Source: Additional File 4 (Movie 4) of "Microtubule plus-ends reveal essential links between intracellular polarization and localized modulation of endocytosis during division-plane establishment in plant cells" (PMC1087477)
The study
The authors film living, cultured tobacco BY-2 cells stably transformed with fluorescent microtubule markers, using confocal time-lapse imaging, to examine what microtubules do as a plant cell prepares to divide and then divides.

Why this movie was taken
It is part of the description of endoplasmic microtubules, those running through the cell interior between the nucleus and the cell cortex, at the onset of cell division (preprophase). No drug treatment is mentioned. The cell expresses GFP-AtEB1 (green), a fusion protein that marks the growing plus ends of microtubules, so a moving green spot reports where, and in which direction, a microtubule is growing. There is one panel and one colour. The movie covers 6.5 min of real time in 73 frames (about 5 s apart if evenly spaced), played 110 times faster. No clock or scale bar is visible in the first and last frames, and no structures are labelled there; the first carries only an author credit.

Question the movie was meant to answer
In which directions do the endoplasmic microtubules grow, and how do growing ends behave relative to one another?

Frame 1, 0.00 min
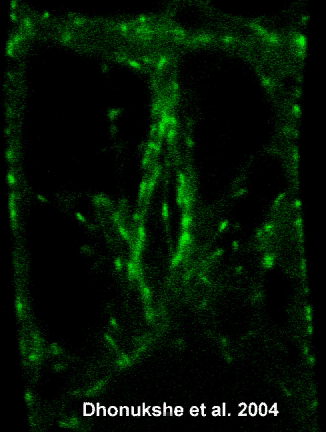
This is a vacuolated tobacco BY-2 cell preparing to divide, in which endoplasmic microtubules run through cytoplasmic strands that cross the vacuole and link the nuclear region to the cortex. Plant cells have no centrosomes; the nuclear surface is known to nucleate perinuclear microtubules in cycling plant cells [PMC3842039], and the cortex is another nucleation site. During preprophase the nucleus is held at the future division site while cortical microtubules gather into the preprophase band. EB1 binds the growing plus end and is lost when growth stops, so GFP-AtEB1 reports polymerising ends rather than whole microtubules. Following these comets will show whether ends grow outward from the nucleus, inward from the cortex, or both, and whether neighbouring ends travel together or converge.

Many microtubules are already growing. Short, elongated comets line up along a thick strand that leaves the cytoplasm beneath the end wall and splits into branches around dark vacuole, while others lie on oblique paths fanning toward both side walls. The strands converge on hazy cytoplasm that caps a large, rounded, comet-free dome deeper in the cell. The dome is probably the nucleus, although it has no bright rim and is almost as dark as the vacuoles, so another vacuole is possible. Spots along the side walls are probably cortical microtubule ends seen in optical section. One still frame gives their alignment but not their direction.

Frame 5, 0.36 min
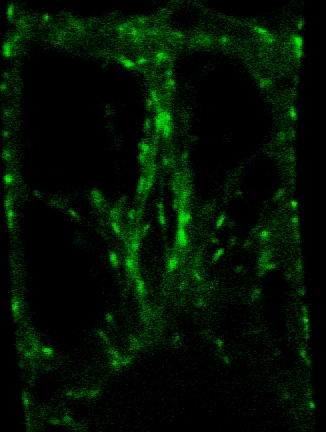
Microtubules on the flanks of the endoplasmic array seem to be growing outward, from the central convergence region toward the cortex, although this rests on very little movement. The opening image is held until the last time point, so the change probably represents a single acquisition step and gives no reliable growth rate. Once the whole cell's slight sideways drift is discounted, an isolated comet in the vacuole-crossing cytoplasm on one flank lies a little nearer its side wall. A comet on the opposite flank has advanced a short way along its oblique path, away from the convergence. Both stay aligned with their tracks, as expected if EB1 is riding tips that lengthen by adding tubulin.

The comet between the two main branches has hardly advanced. Along the thick strand, comets are too crowded to pair between images, so growth in both directions remains possible there. Spots that dimmed or appeared may mark ends pausing, starting growth or crossing the focal plane. No convergence of ends can be established yet.

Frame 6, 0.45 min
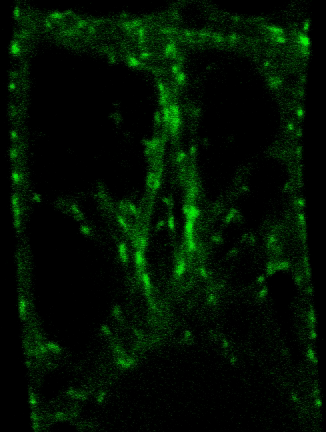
Several microtubules continue to grow away from the central convergence region, which makes outward growth more likely on both flanks. After correcting for sideways drift of the whole cell, the isolated comet near one side wall is again closer to the cortex, and the comet behind it appears to follow. On the opposite flank, the best-defined oblique comet has advanced outward, while its neighbour has dimmed and can no longer be paired securely. In the thick strand, a few separable comets have shifted toward the end wall, suggesting that microtubules also extend lengthwise to that cortex.

Growth is probably not all outward: the comet between the main branches, which had hardly moved before, now has its bright end slightly nearer the convergence, with a separate weaker spot behind it. This could be a microtubule growing inward, but one step cannot exclude strand movement or focus change. Merged signal in the branches may be bundled or overlapping ends, so convergence remains unproven.

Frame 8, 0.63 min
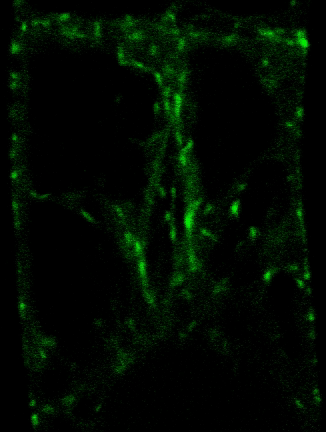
Endoplasmic microtubules are growing mainly outward, but the case for a minority of inward-growing ends is now stronger. Between the main branches, the brighter comet advances toward the central convergence in successive steps as large as those of most outward-growing ends, while weaker ones beside it and on its end-wall side advance toward the end wall. Opposite movement of such close neighbours argues against shifting cytoplasm. On one flank, comets still lie along the vacuole-crossing strand, one of them close to the side cortex, but the apparent jumps between images are several times the usual step, so which end reached the cortex cannot be told.

Ends also begin to converge. On the opposite flank, two comets form a narrow V whose tip points outward, then become one compact signal as they advance. Nearer the middle, an oblique comet approaches the adjacent bright branch. Growing tips probably meet other microtubules and may be guided together by bundling proteins or narrow strands; overlap in depth remains possible. Beneath the end wall, comets align along the curved vacuole margin, suggesting that cytoplasmic shape also channels growth.

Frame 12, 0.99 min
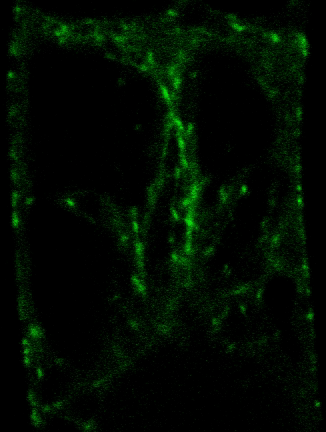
Endoplasmic microtubules are growing in both directions through the same narrow space, and one oblique end has now met a bundle. Between the main branches, two ends advance step by step toward the central convergence. A third grows toward the end wall, and a fourth veers outward into the bright branch. The V that briefly formed there was an inward and an outward end passing close together before separating. Such opposed paths cannot come from bulk streaming and imply antiparallel or mixed polarity, with some plus ends probably arising at or near the cortex.

The oblique microtubule seen approaching the bright branch reaches it, and its comet merges with the bundle's signal. Capture by crosslinking proteins is a likely cause, but its later path is hidden.

On both flanks, trailing ends follow leaders outward along shared tracks. On the vacuole-crossing strand, one end approaches the side cortex in steps that mostly shorten while its comet shrinks beside the wall, probably because growth slows there, though it may be leaving focus.

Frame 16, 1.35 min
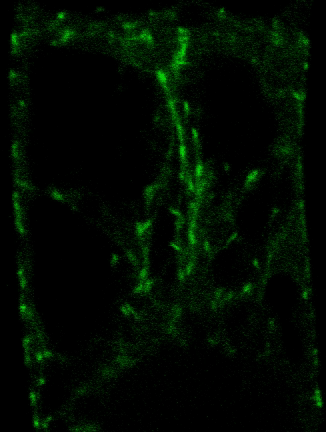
Endoplasmic microtubules keep growing mainly toward the cortex, often one behind another. Beside the thick strand, two ends extend toward the end wall in single file along nearly the same narrow path. On the strand itself, two ends diverge where it meets the end-wall cytoplasm. A fresh oblique comet advances steadily toward one side wall, and on the opposite flank the trailing comet continues its slow approach to the cortex.

Opposed growth persists. One end in the strand probably moves inward while neighbours move outward, and an inward end between the branches turns into the adjacent branch, where its comet is lost in the shared signal. Traffic is not only convergent: another oblique end appears to leave that branch and cross the gap.

Near one side wall, a leader becomes larger as the weaker comet behind it disappears, so the follower may have caught up. Shared tracks could reflect crosslinking to existing microtubules or confinement by thin cytoplasmic strands; EB1 alone cannot distinguish these.

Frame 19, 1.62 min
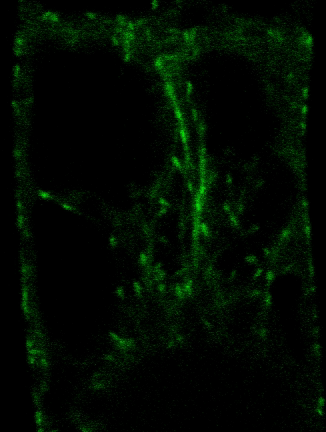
Growth away from the nuclear region dominates this interval, and oblique ends from opposite branches are converging. The end leaving the bright branch continues across the gap while another, from the facing branch, grows up to meet it; their comets now touch. These microtubules probably cross or contact each other, though overlap in depth remains possible and any bundling would show only in their later paths.

On the other side of the bright branch, an end advancing toward the end wall angles in until it lies almost against the branch, consistent with guidance along existing microtubules. The traffic also spreads: another end peels obliquely off the thick strand.

Several short comets at the margin of the convergence region advance outward together, which supports nucleation near the nucleus. The single-file pair keeps its spacing, suggesting similar growth rates. A new follower appears behind the outward-growing leader on one flank, while the large oblique comet opposite fades, probably through stalled growth or loss of focus.

Inward growth persists beneath this outflow. An end that has come down between the branches advances to the inner margin of the bright branch, and on the flank beyond that branch a faint isolated comet steps toward the nuclear side.

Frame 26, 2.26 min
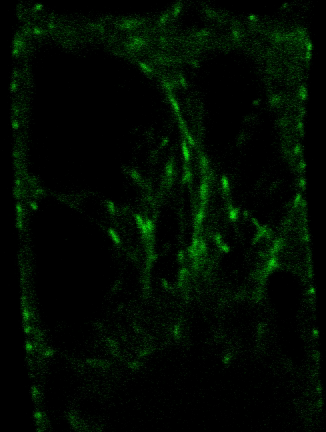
Endoplasmic microtubules are growing past one another as well as together, and the pair that had touched in the gap turns out to have crossed. One end continues obliquely away toward the vacuole, while the other grows outward until its comet merges with the strand beside the bright branch. Meeting therefore does not oblige ends to bundle; depth or encounter angle may decide.

On the other side of the bright branch, an end grows inward, step by step, as another advances outward along nearly the same line. They overlap, then separate in opposite directions, which is strong evidence for antiparallel microtubules. The inward end is then joined by an oblique one, and their comets now coincide.

Elsewhere, two ends advance side by side from the convergence region above a shared faint stem, then splay slightly. On one flank, the single-file comets disappear near the side cortex, probably because growth stopped there or moved out of focus.

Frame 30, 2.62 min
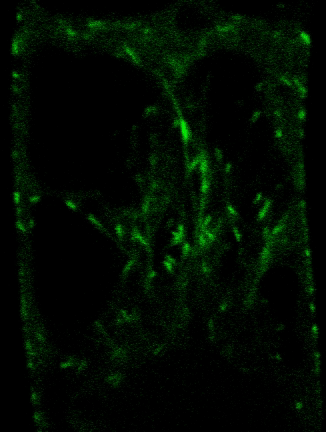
Outward growth is being renewed from the nuclear side while ends along the thick strand still grow both ways. A fresh cluster of short comets appears at the base of the branches, at the margin of the convergence region, and several advance toward the end wall, as expected if nucleation near the nucleus keeps supplying new microtubules. Two ends again grow in single file along the vacuole-crossing strand toward one side cortex, and another follows the curved vacuole margin beneath the end wall.

Where the thick strand forks, a bright end advances outward in even steps while a weaker one probably passes it inward, down the neighbouring branch. Just below, a small comet leaves one branch and bridges the narrow gap until it joins the signal of the other. This end has switched tracks, perhaps captured by crosslinkers.

The pair that had splayed above a shared stem grows outward and dims. The two ends that had coincided separate again, so their meeting was not lasting coalignment.

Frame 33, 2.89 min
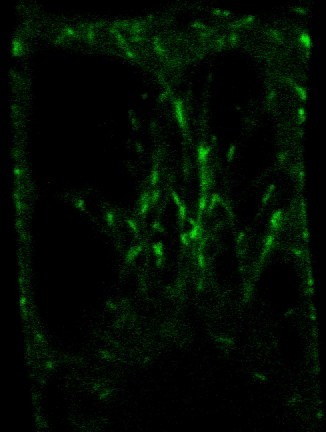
Endoplasmic ends keep growing mostly toward the cortex, and they are again meeting beside the bright branch. One oblique end crosses the gap toward this branch while a second, starting against the branch, advances more directly outward. Their comets meet in an inverted V, which shows convergence but not yet bundling. The end that had bridged the forked strand now forms one compact comet with its neighbour and moves slowly outward along the branch. They share a path over these few frames, but too briefly to say that they are attached.

From the fresh cluster near the convergence region, two ends emerge nearly in line and grow outward, angled away from the bright branch, while a third leaves more obliquely. Outflow from the nuclear side therefore spreads as well as converges.

Inward growth is clear in two places. At the bright branch's inner end, a comet advances in even steps into the convergence region, and a faint end in the branch facing it probably does the same. On the flank, an isolated inward-growing end continues toward the nuclear side. On the opposite flank, one leader fades near the side cortex as a follower advances, probably because its growth stopped or it left focus.

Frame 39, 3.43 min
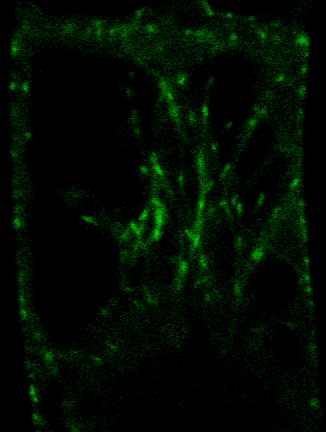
Most endoplasmic microtubules keep growing toward the cortex, and the inverted V beside the bright branch has resolved into a crossing or brief contact rather than a shared path. One end seems to merge with the branch's signal, while the other moves obliquely outward and away from it. Along the faint path left by the oblique end, another comet then advances toward the branch, suggesting repeated use of a track or thin strand.

Ends also cross to the opposite side: one leaves the bright branch, traverses the gap step by step and meets the facing branch, with a second following more directly outward. At the outer part of the bright branch, the compact comet formed when the bridging end met its neighbour splits again: one end continues toward the end wall while the other veers off obliquely toward the side cortex. Their coalignment lasted only a fraction of a minute, so a shared path here was not lasting bundling.

At the branch's inner end, a comet advances toward the convergence region in successive steps, sustaining mixed polarity. On both flanks, ends still follow one another outward; one follower slows before reaching the side cortex as its leader fades. Comets in the facing branch overlap too closely to tell bundling from crossing.

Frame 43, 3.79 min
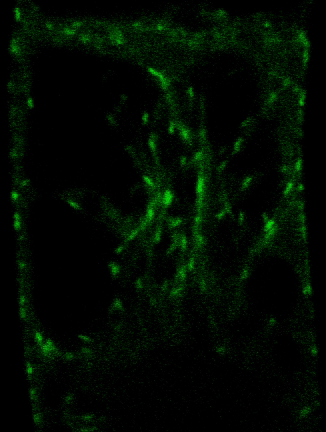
Endoplasmic microtubules are still growing mainly outward, and the clearest event is two ends parting company. A compact comet that had been growing straight outward between the two branches resolves into two: one veers obliquely and advances step by step until its comet merges with the long central branch, while the other keeps growing straight outward in the gap. Two microtubules had probably shared this path. The oblique end may be captured by the branch through crosslinking proteins, steered by a thin cytoplasmic strand, or simply crossing it.

Opposed growth also continues. In the thick strand, one end advances inward as an oblique end from beside the central branch grows outward; nearly in line, they meet in one elongated signal, consistent with antiparallel overlap. On the other side of the central branch, another end grows inward toward the convergence region.

Ends disperse too: one leaves the inner part of the central branch toward the facing branch, and a leader and follower grow away toward the opposite flank. Where the thick strand meets the end-wall cytoplasm, outward-growing ends bend along the vacuole margin, supporting channelling by cytoplasmic shape.

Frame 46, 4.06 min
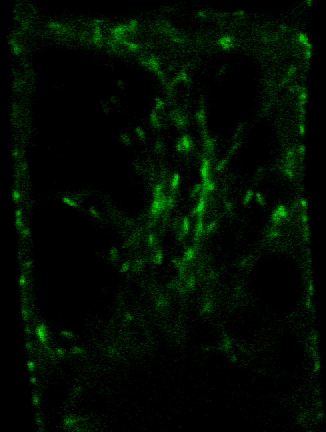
Endoplasmic ends are converging from both growth directions. In the cytoplasm between the central branch and one side wall, an outward-growing end advances obliquely while another leaves the large group of comets near that wall and grows back across the gap. They approach until they form an inverted V, almost touching. They may bundle or cross, as earlier pairs did.

Nearer the central branch, an inward-growing end angles step by step until it lies beside the branch. A faint comet on the branch's other side comes up against it from the opposite gap. Ends of either polarity can therefore be drawn toward the same bundle, probably by crosslinkers or narrow cytoplasm.

Most other traceable ends grow outward. One leaves the facing branch and advances steadily toward the end wall. Two ends headed toward the side wall fade after their outward steps, probably through stalled growth or loss of focus. On the opposite flank, the leader barely advances, and the spot behind it gains no clear ground.

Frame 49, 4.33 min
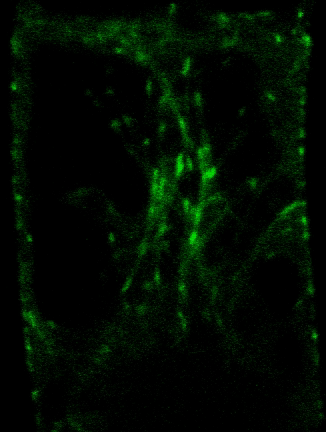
Endoplasmic ends are still converging, and the inverted V in the gap has closed. Its two comets join at the apex, become one compact signal and shift slightly outward while dimming. This suggests brief coalignment, though crossing in depth or stalled growth would look similar.

Beside the central branch, an outward-growing end and an oblique end approaching from the outer cytoplasm also meet in one bright patch against the branch. Ends of opposite direction can therefore converge on the same bundle, probably through crosslinking or confinement in narrow cytoplasm.

Inward growth is well represented here. Between the branches, a compact signal resolves into two ends: one grows toward the end wall, while the other grows inward until it lies beside a steadily outward-growing comet. Near the inner end of the facing branch, two more ends run steadily toward the nuclear side, one along the vacuole margin. These again indicate antiparallel microtubules.

Near the side wall, clustered ends draw out into an arc along the vacuole margin that reaches the cortex, consistent with cytoplasmic channelling. On the opposite flank, the leader stalls and fades before reaching its cortex, and its follower disappears too.

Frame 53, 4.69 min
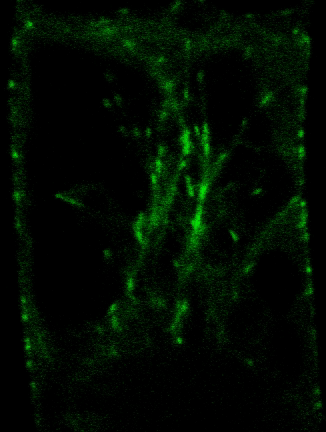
Endoplasmic ends still grow in opposite directions through the space between the branches. The inward-growing end there, having passed one outward neighbour, meets a second coming from the nuclear side. They close in over successive steps, coincide, then draw out into an elongated signal, as expected if two antiparallel tips slide past each other. The brighter outward end meanwhile approaches another comet, and their signals become one elongated patch.

On the central branch, two side-by-side ends advance together toward the end wall, nearly coalesce, then separate at their tips, so a shared path need not mean lasting attachment. The bright patch where ends met beside this branch does not persist as a bundle: an oblique end grows out of it toward the side cortex. Farther along roughly the same faint path, two more ends advance outward, probably guided by a thin strand. The leader nears an oppositely angled comet by that cortex until only one signal remains, through merging or loss of one end.

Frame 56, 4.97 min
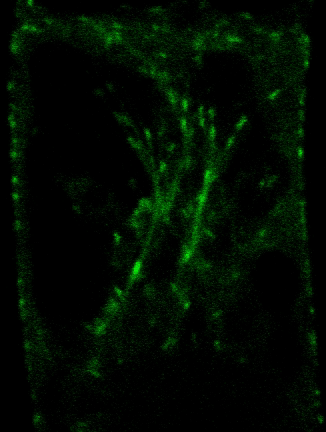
Endoplasmic microtubules are converging near the nuclear side but dispersing as they approach the cortex. Two ends enter from the margin of the convergence region: one moves obliquely onto the inner end of the central branch, while another grows steadily outward along the stem of the facing branch. Farther out, ends splay. A leader and follower grow along the oblique arm of the central branch, beside a straighter group heading for the end wall, and ends also diverge where the facing branch frays. Shared paths therefore seem temporary, probably because crosslinkers or narrow cytoplasm guide tips only over certain stretches.

Between the branches, the inward-growing end keeps advancing in even steps while dimming. It has passed its outward neighbours, which supports antiparallel sliding-by rather than collision and stalling. Out in the vacuole-crossing cytoplasm beyond the oblique arm, two small comets close in on each other along one oblique line, overlap and then lie side by side, perhaps another opposed pair.

Beside the facing branch, comets form a bowed, merged signal too broad to give a growth direction. On that flank, the vacuole-crossing comet fades into a diffuse veil before reaching the cortex, through stalled growth or loss of focus.

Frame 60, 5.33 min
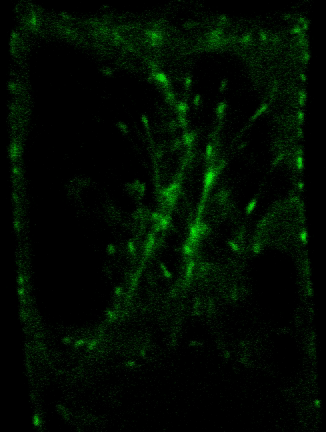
Opposed growth on one flank is now unusually clear. The two comets that had overlapped in the vacuole-crossing cytoplasm beside the central branch draw apart along one oblique line. One steps toward the nuclear side, its comet sharpening as it goes, while the other moves a short way toward the side cortex before it is lost. Bulk streaming cannot drive both, so two antiparallel microtubules have probably grown past each other. The inward one was first seen out in this cytoplasm, not at the wall, so where it was nucleated is unknown, although a site at or near the cortex is likely. Another end grows from the branch's inner part toward the same wall on a neighbouring course and has not met this pair.

Outward growth still dominates. Two ends advance in single file along the central branch with nearly constant spacing, suggesting similar polymerisation rates on a shared bundle. Farther out, a leader follows the oblique arm toward the side cortex while its follower fades. Ends from the facing branch splay toward the vacuole.

The bowed signal beside the facing branch becomes a compact comet directed outward, then blurs, probably through stalled growth or loss of focus.

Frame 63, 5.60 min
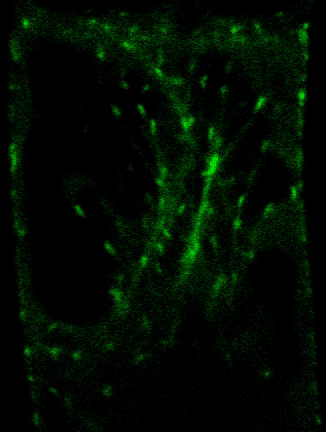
Endoplasmic microtubules are growing in both directions along one flank track, where opposed ends have probably passed each other. The inward end there advances again, its comet lengthens, then two comets separate: one farther inward, the other slightly outward. Antiparallel sliding-by fits best, although the outward end was not visible before the overlap, so a second inward end remains possible.

The other end on this flank, heading from the branch's inner part toward the wall, never meets that pair. It grows obliquely until it reaches a comet that has itself been creeping inward along the vacuole margin, and only one signal remains, through convergence or loss of one end.

The best sign of inward growth from the cortical side comes from the end wall. A comet that has just left the cytoplasm beneath it crosses the vacuole margin toward the nuclear side in even steps, and another leaves the curved strand nearby in a similar direction.

Outward growth continues elsewhere. A comet leaves the facing branch and steps into the gap, and beyond it several ends extend in even steps, two of them in single file. The leading end on the central branch also keeps growing steadily, while the leader on its oblique arm slows and shortens, probably as polymerisation falters.

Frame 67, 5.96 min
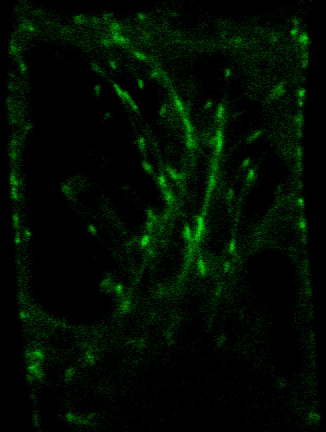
Opposed ends on one flank have now clearly separated, strengthening the case for antiparallel microtubules sliding past each other. The inward end moves step by step toward the nuclear side and the outward one toward the side cortex, opening a wide gap along their shared faint track. Both keep growing after the encounter, so meeting did not halt either. Beneath the end wall, a second inward end follows close behind the path of the first, entering the vacuole-crossing cytoplasm in even steps, so plus ends keep arriving from the cortical side.

Convergence continues among outward-growing ends. On the other side, two comets approach each other beyond the facing branch and become one elongated signal pointing toward the end-wall cytoplasm, probably joining a common track. An end beside the thick strand crosses the narrow gap until it touches the leading comet on the central branch; another leaves the strand obliquely, still short of contact. Crosslinker capture could follow, but earlier pairs crossed.

New ends emerge from the bright patch at the central branch's inner end, advancing outward side by side, which again supports supply from the nuclear side. The leader on the oblique arm dims near its cortex, through stalled growth or loss of focus.

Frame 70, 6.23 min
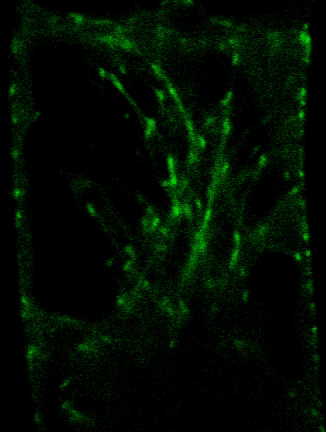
Endoplasmic ends are still passing one another and converging. On the flank beside the central branch, an inward-growing end and an outward-growing one close in near the nuclear side, coincide, then draw out into an elongated signal with separating tips, again fitting antiparallel microtubules sliding past each other. Two outward ends farther along that track keep advancing toward the cortex, the leader dimming.

Convergence is clearest on the facing branch. Two ends angled toward each other at its middle become one elongated comet. Farther out, an end growing alone through the vacuole-crossing cytoplasm joins the tip of the oblique arm, while others gather into one large comet at the arm's base. Crosslinking or confinement in narrow cytoplasm probably draws them together, though overlap in depth remains possible. Nearer the nucleus, an end probably growing inward down this branch meets another crossing from the central branch.

On the opposite flank, a follower advances steadily as its leader fades, probably through stalled growth or loss of focus.

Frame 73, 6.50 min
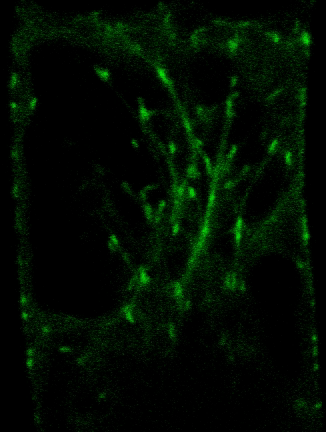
Endoplasmic microtubules end the movie growing mainly outward, but a clear minority grow inward. One inward tip extends step by step from the curved strand beneath the end wall, crosses the gap and reaches the long straight strand leading toward the nucleus. Crosslinker capture or a thin cytoplasmic bridge could guide it, but the movie ends before bundling can be tested. On the branch bordering the large vacuole, one end advances outward while another grows inward, so their separation widens steadily, strengthening the case for mixed polarity.

Tips also disperse: one grows outward and peels off the straight strand, while others extend toward the side cortex. On the oblique arm, the leader disappears as its follower advances, probably because growth stopped or it left focus.

Overall, endoplasmic plus ends grow both ways. Of the ends that stay in view on a straight course for about 40 s or more, roughly four in five grow toward the cortex and one in five inward, at similar speeds. They often converge, but many cross or separate, so meeting alone does not establish stable bundling.

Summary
In this vacuolated BY-2 cell, endoplasmic microtubules run through cytoplasmic strands between the presumed nuclear region and the cortex, and GFP-AtEB1 marks only their growing plus ends. From the start, comets line the strands and fan toward the side walls. By 0.63 min most ends are growing outward, with a few growing inward, and this balance holds to the end. New comets repeatedly emerge at the nuclear margin (1.62, 2.62, 5.96 min), as expected if nucleation there keeps supplying the array; other ends enter from beneath the end wall and grow inward (5.60–5.96 min). Opposed ends pass each other on shared paths (0.99, 2.26, 4.69, 4.97–5.33, 5.60–5.96 min), so the microtubules there have mixed polarity. Ends also meet at angles: some merge with another end's or a branch's signal (2.62–2.89, 3.79 min), but the pair formed at 2.62–2.89 min had split by 3.43 min, and others cross or separate (2.26, 3.43 min). Many comets fade near the cortex, probably because growth stops or the tip leaves focus. The strands themselves are remodelled, from a thick forked strand at first to straighter, fanning tracks by 4.97–6.50 min.

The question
Endoplasmic plus ends grow in both directions, mostly from the nuclear side toward the cortex, with a clear inward minority. This part is answered clearly: of the ends followed on straight paths for about 40 s or more, 85 grew outward and 24 inward, about one in five inward, at similar speeds. Opposed neighbours at 0.99 and 2.26 min, and opposed ends drawing apart at 5.33 and 5.96 min, rule out bulk streaming there. How ends behave relative to one another is answered only partly. They follow shared tracks, converge (2.89, 4.06–4.33, 3.79, 6.23 min), grow past each other and disperse (3.43, 3.79, 4.97 min). Convergence is common, but lasting bundling is not established, because EB1 does not show whole microtubules and a single optical section can hide separation in depth.

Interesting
Ends that meet head-on often keep growing (2.26, 5.33, 5.96 min). Antiparallel microtubules might then be crosslinked along their overlap, perhaps by MAP65 proteins; in vitro, MAP65-1 links antiparallel microtubules [PMC3578873]. I am fairly confident of the passing but not of any crosslinking. Imaging EB1 with a microtubule marker and tagged MAP65 would test it.

Followers repeatedly use a leader's track, often at nearly constant spacing (1.35, 5.33 min). They may be guided by existing microtubules or confined in thin cytoplasm. The repetition is clear, the cause uncertain. Labelling microtubules, actin and cytoplasm together, then severing a track by laser, could separate these.

The strands change from a thick fork to a fan of straighter tracks between 0.00 and 4.97 min. Microtubules and actin may be reshaping strands that help position the nucleus. I am moderately sure of the change, although focal drift could contribute. Volumetric imaging with a nuclear marker, with and without low-dose oryzalin or latrunculin, would test this.

